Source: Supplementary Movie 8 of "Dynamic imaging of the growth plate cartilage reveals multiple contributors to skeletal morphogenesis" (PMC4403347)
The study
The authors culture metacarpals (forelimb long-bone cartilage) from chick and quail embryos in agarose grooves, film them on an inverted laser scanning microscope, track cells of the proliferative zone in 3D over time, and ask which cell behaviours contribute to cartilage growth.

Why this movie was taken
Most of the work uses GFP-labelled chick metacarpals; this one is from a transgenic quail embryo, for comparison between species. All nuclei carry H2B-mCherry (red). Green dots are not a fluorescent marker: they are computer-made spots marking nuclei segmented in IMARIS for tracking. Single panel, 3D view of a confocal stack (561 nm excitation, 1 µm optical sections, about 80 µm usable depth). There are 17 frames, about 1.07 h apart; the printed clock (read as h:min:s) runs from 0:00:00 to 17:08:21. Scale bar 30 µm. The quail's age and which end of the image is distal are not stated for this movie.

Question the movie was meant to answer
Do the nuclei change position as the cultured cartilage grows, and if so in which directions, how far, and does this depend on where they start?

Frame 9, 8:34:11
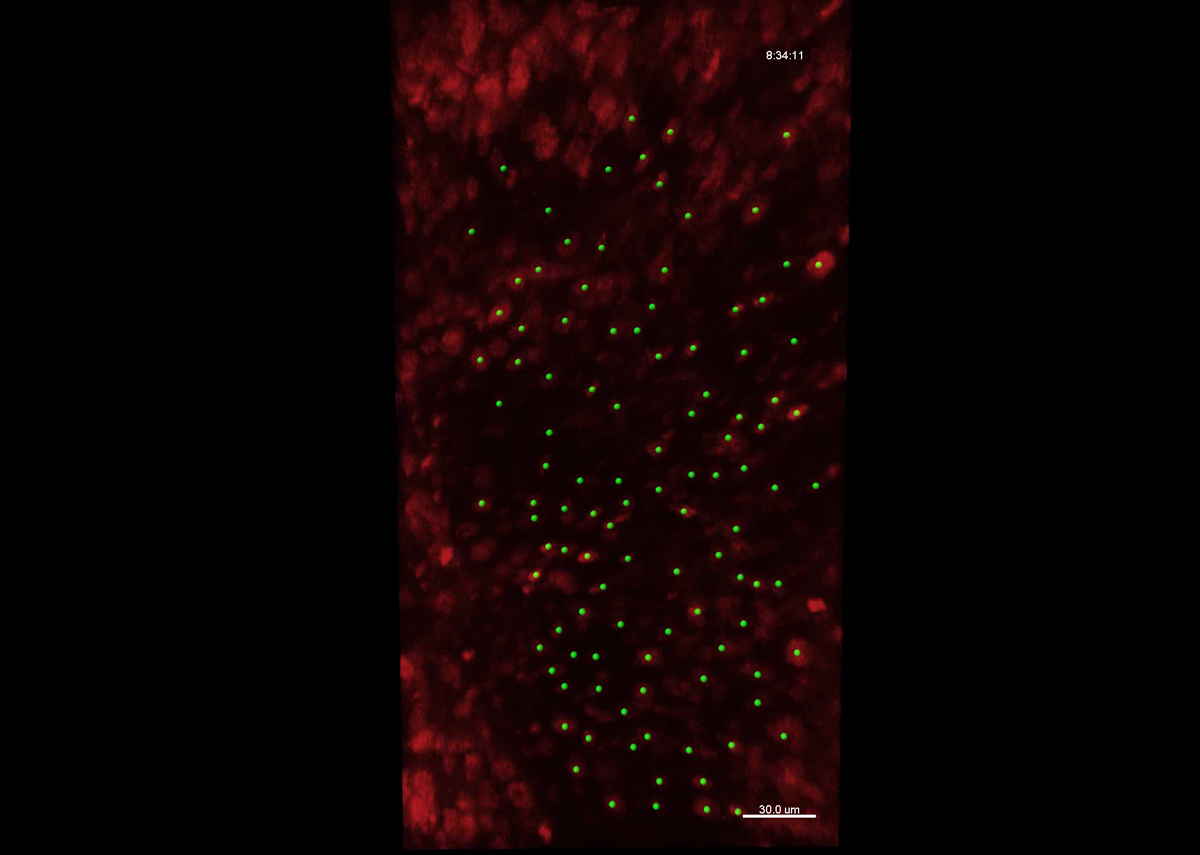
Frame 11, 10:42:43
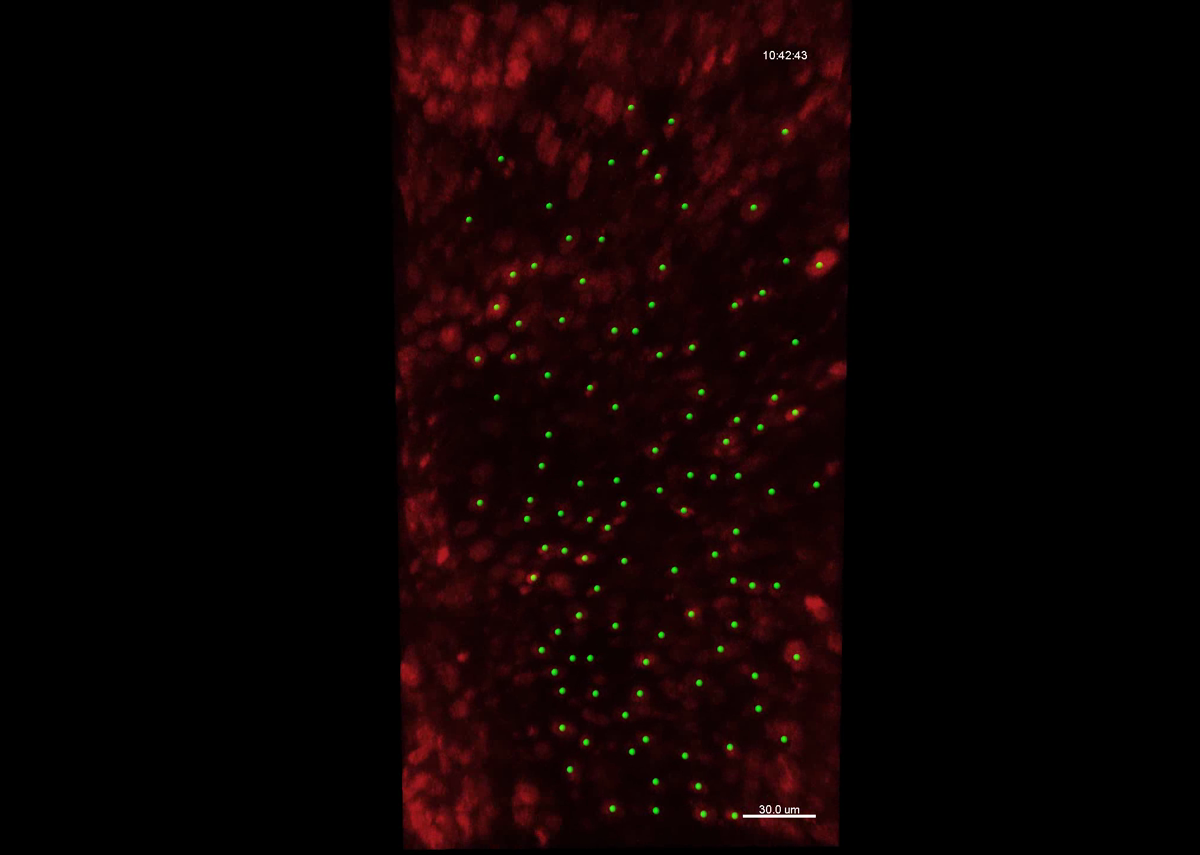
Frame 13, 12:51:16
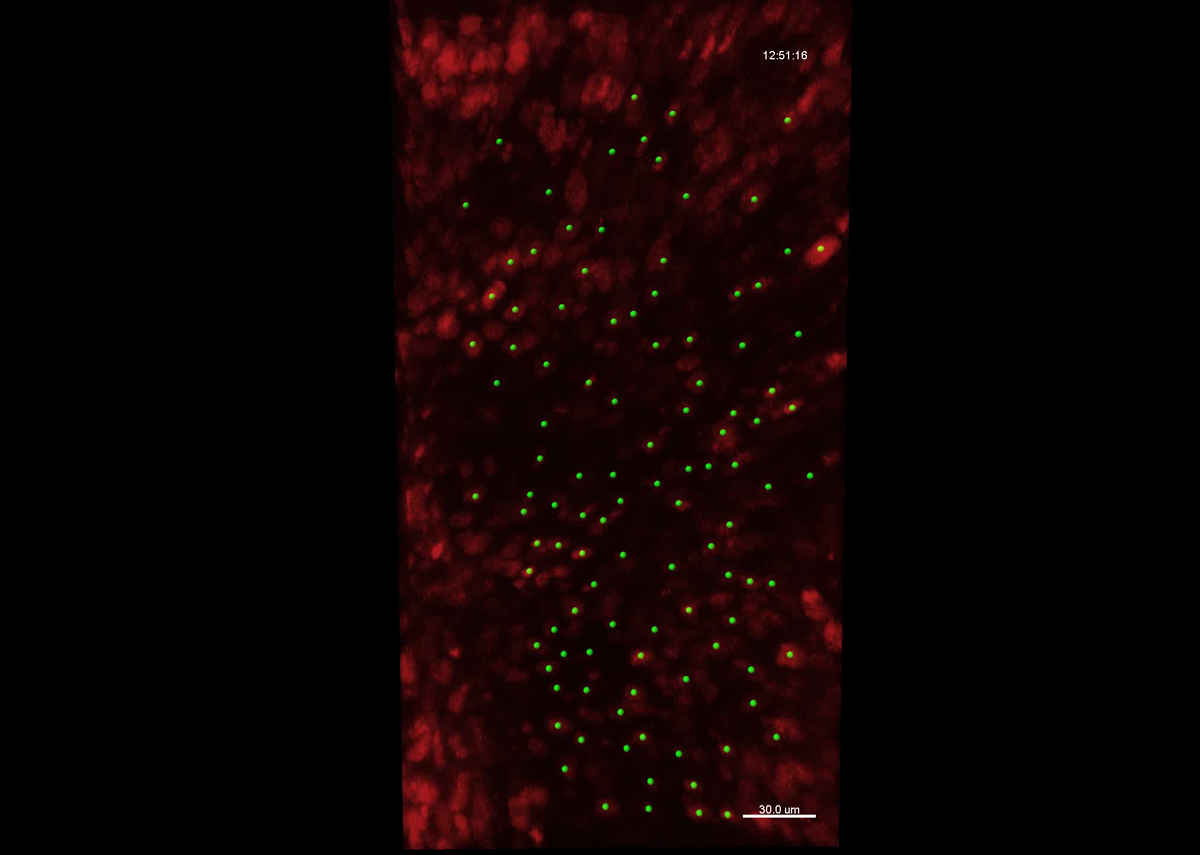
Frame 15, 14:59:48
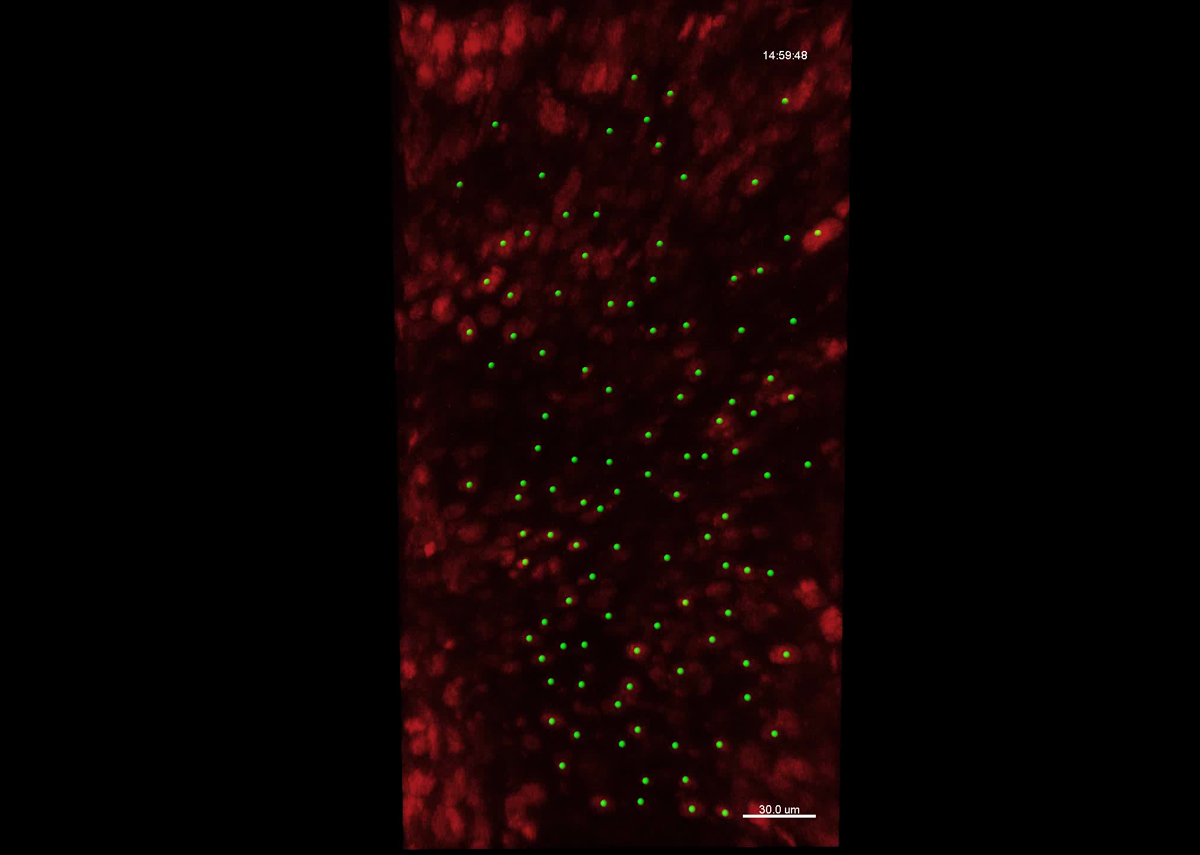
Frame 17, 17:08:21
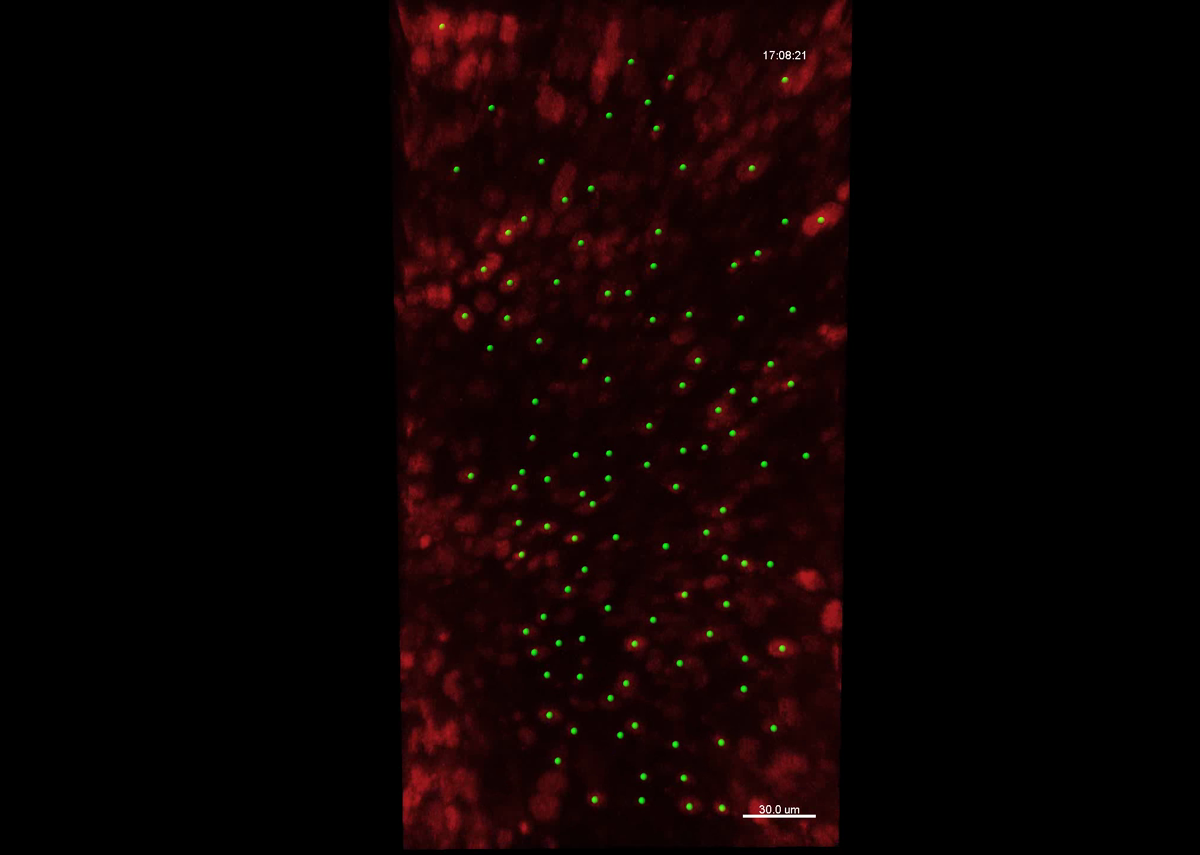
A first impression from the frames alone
A large nucleus moves against the tissue flow, from the crowded end into the core, and becomes elongated along the bone axis. Frames: a blurred, rounded nucleus at the crowded edge (frames 8-9) appears to continue as an elongated one, very roughly 15-18 µm by 8-9 µm, in frames 11-17. From frame 8 to frame 14 it shifts about 14 µm toward the far end while nearby tracked nuclei advance about 13 µm the other way, a relative displacement of roughly 25 µm. It then moves forward more slowly than its neighbours. A second large blob ahead of it stays nearly still in frames 8-12 and then follows the flow. Established: chondrocytes are normally caged in matrix and should follow its deformation. Inference: it could be a cell crawling over or under the cartilage (perichondrial, blood or other non-chondrocyte cell, since the histone marker is in all cells), a cell squeezing through young matrix, or two nuclei at different depths read as one. The notes treat the core as moving smoothly and do not mention it.

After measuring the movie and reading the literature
One large nucleus lags behind growing cartilage
In one cultured quail bone rudiment, one large elongated nucleus stays nearly in place for about four to six hours while the 109 tracked cartilage nuclei around it move toward the crowded end; it may be a mobile non-cartilage cell on or near one face of the tissue, but the movie fixes neither its depth nor its identity.

The tests that would say what this cell is, its depth in the raw stacks and a membrane or lineage marker, cannot be run from the movie. What follows is a motion result on 1 nucleus in 1 specimen.

Cells in young cartilage are expected to ride with the matrix. In this rudiment 109 marked nuclei do: position along the bone predicts their motion from frame 11 to 17 with an error of 1.5 µm. One unmarked, elongated nucleus, about 15-19 by 7-9 µm, does not. In frames 13-17 its upper end moves 3 µm while neighbours move 13.9 µm. It lags local flow by 10.9 µm, against a maximum of 5.2 µm among 109 tracks in the same test. Movie 7, another rendering of the same stack, shows the same body.

True backward motion is less secure. The centroid shifts 4.2 µm away from the crowded end between frames 11 and 13 while neighbours advance 5.3 µm, but all of it falls in one step and my windows cut the object in frames 11 and 13. The unwindowed profile still shows the lower edge advancing 4-5 µm. The larger 17 µm slip for frames 11-17 depends on the hand-set frame 11 limit.

The earlier story is unproven. The rounded nucleus of frames 8-10 combines a small bright nucleus that follows the tissue with a large pale body that was already elongated in frames 5-7. At frame 11 signal appears 8 µm further into the core within one interval; either the pale body moved or another nucleus arrived.

My best guess, at about even odds, is a motile perichondrial or fibroblast-like cell near one face of the tissue. A tracked nucleus overlaps it in projection, and one other hand-picked large nucleus leaves the flank by 7.6 µm backward and 5.5 µm inward against only 3 neighbours. Evidence against is substantial: parallax places the object within the range of core nuclei, its sign is uncalibrated, blob 2 reads alike yet later flows, and after frame 13 the object is simply near rest. A cell in matrix, a leukocyte, or a cell held by the agarose remains possible. Movie 10 could not help. Gradual depth drift does not explain the continued lag.

The parts of the source paper read report collective spreading of tracked nuclei, and no arrow or track follows this object in Supplementary Fig. 5. The nearest other paper opened, PMC6037772, describes no such cell in the passages returned. This is a modest curiosity and does not touch the proposed growth mechanism.

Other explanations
1) A cartilage-lineage cell squeezing through young matrix: about 13%. For: it lies beside the crowded end, and its parallax falls within the range of tracked core nuclei. Against: chondrocytes are normally caged (established), and 0 of 109 tracks behave so.
2) A leukocyte/macrophage or endothelial cell inside or along the tissue: about 12%. For: several µm in one interval. Against: large pale nucleus. No marker.
3) A cell held by agarose or dish, or lying in a layer that does not move, while cartilage slides past: about 15%. For: nearly still in frames 13-17. Against: the frame 12-13 step and the arrival at frame 11.
4) Different nuclei read as one: about even for the frame 8-10 link; about 7% for frames 11-17, where shape, brightness (58-69) and place are continuous, but intervals are 1.07 h and there was no z check.
5) Tissue drift in depth bringing an oblique nucleus into the volume: about 3% as the whole cause. Depth displacements exist but are gradual (Supplementary Fig. 5c), and the lag continues afterwards.

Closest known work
Nearest opened: PMC4403347 (source, passages read). Same specimen and movie; reports collective spreading of tracked nuclei, about 10% of cells with convergent-extension and a minority of daughter rearrangement. Left as new: one untracked nucleus out of step with that flow.
PMC6037772 (opened by keyword only): live two-photon imaging of mouse ulna explants with perichondrium kept; the returned passages mention migration only as future work on vascular invasion.
Not opened, abstracts or openings only: PMC10444880 (chondrocyte rotation in explants), PMC11509684 (static clonal analysis), PMC9705540 (Dlx5+ perichondrial cells do not make cartilage; lineage tracing), PMC2939056 (vascular cells in transgenic quail).
That fibroblast-like cells crawl over explants is established knowledge; no paper showing it on this preparation was found or opened.

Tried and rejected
Linking frames 8-10 to 11-17: unresolved, because that blob includes a small nucleus following the flow. Centroids after frame 14: contaminated by a tracked nucleus. Centroids in frames 11-13: partly set by my windows, so downgraded. Movie 10 as a depth test: its crop edge falls at y about 200, just below. Movie 7/8 parallax as depth: uncalibrated, noisy, and the object's median is inside the core range; no longer counted as real support. Brightness as depth sign: rho 0.05, p 0.15. Flow shear between layers: not excluded, as depth resolution is too weak. Second mover after frame 10: joins a cluster and was not followed.

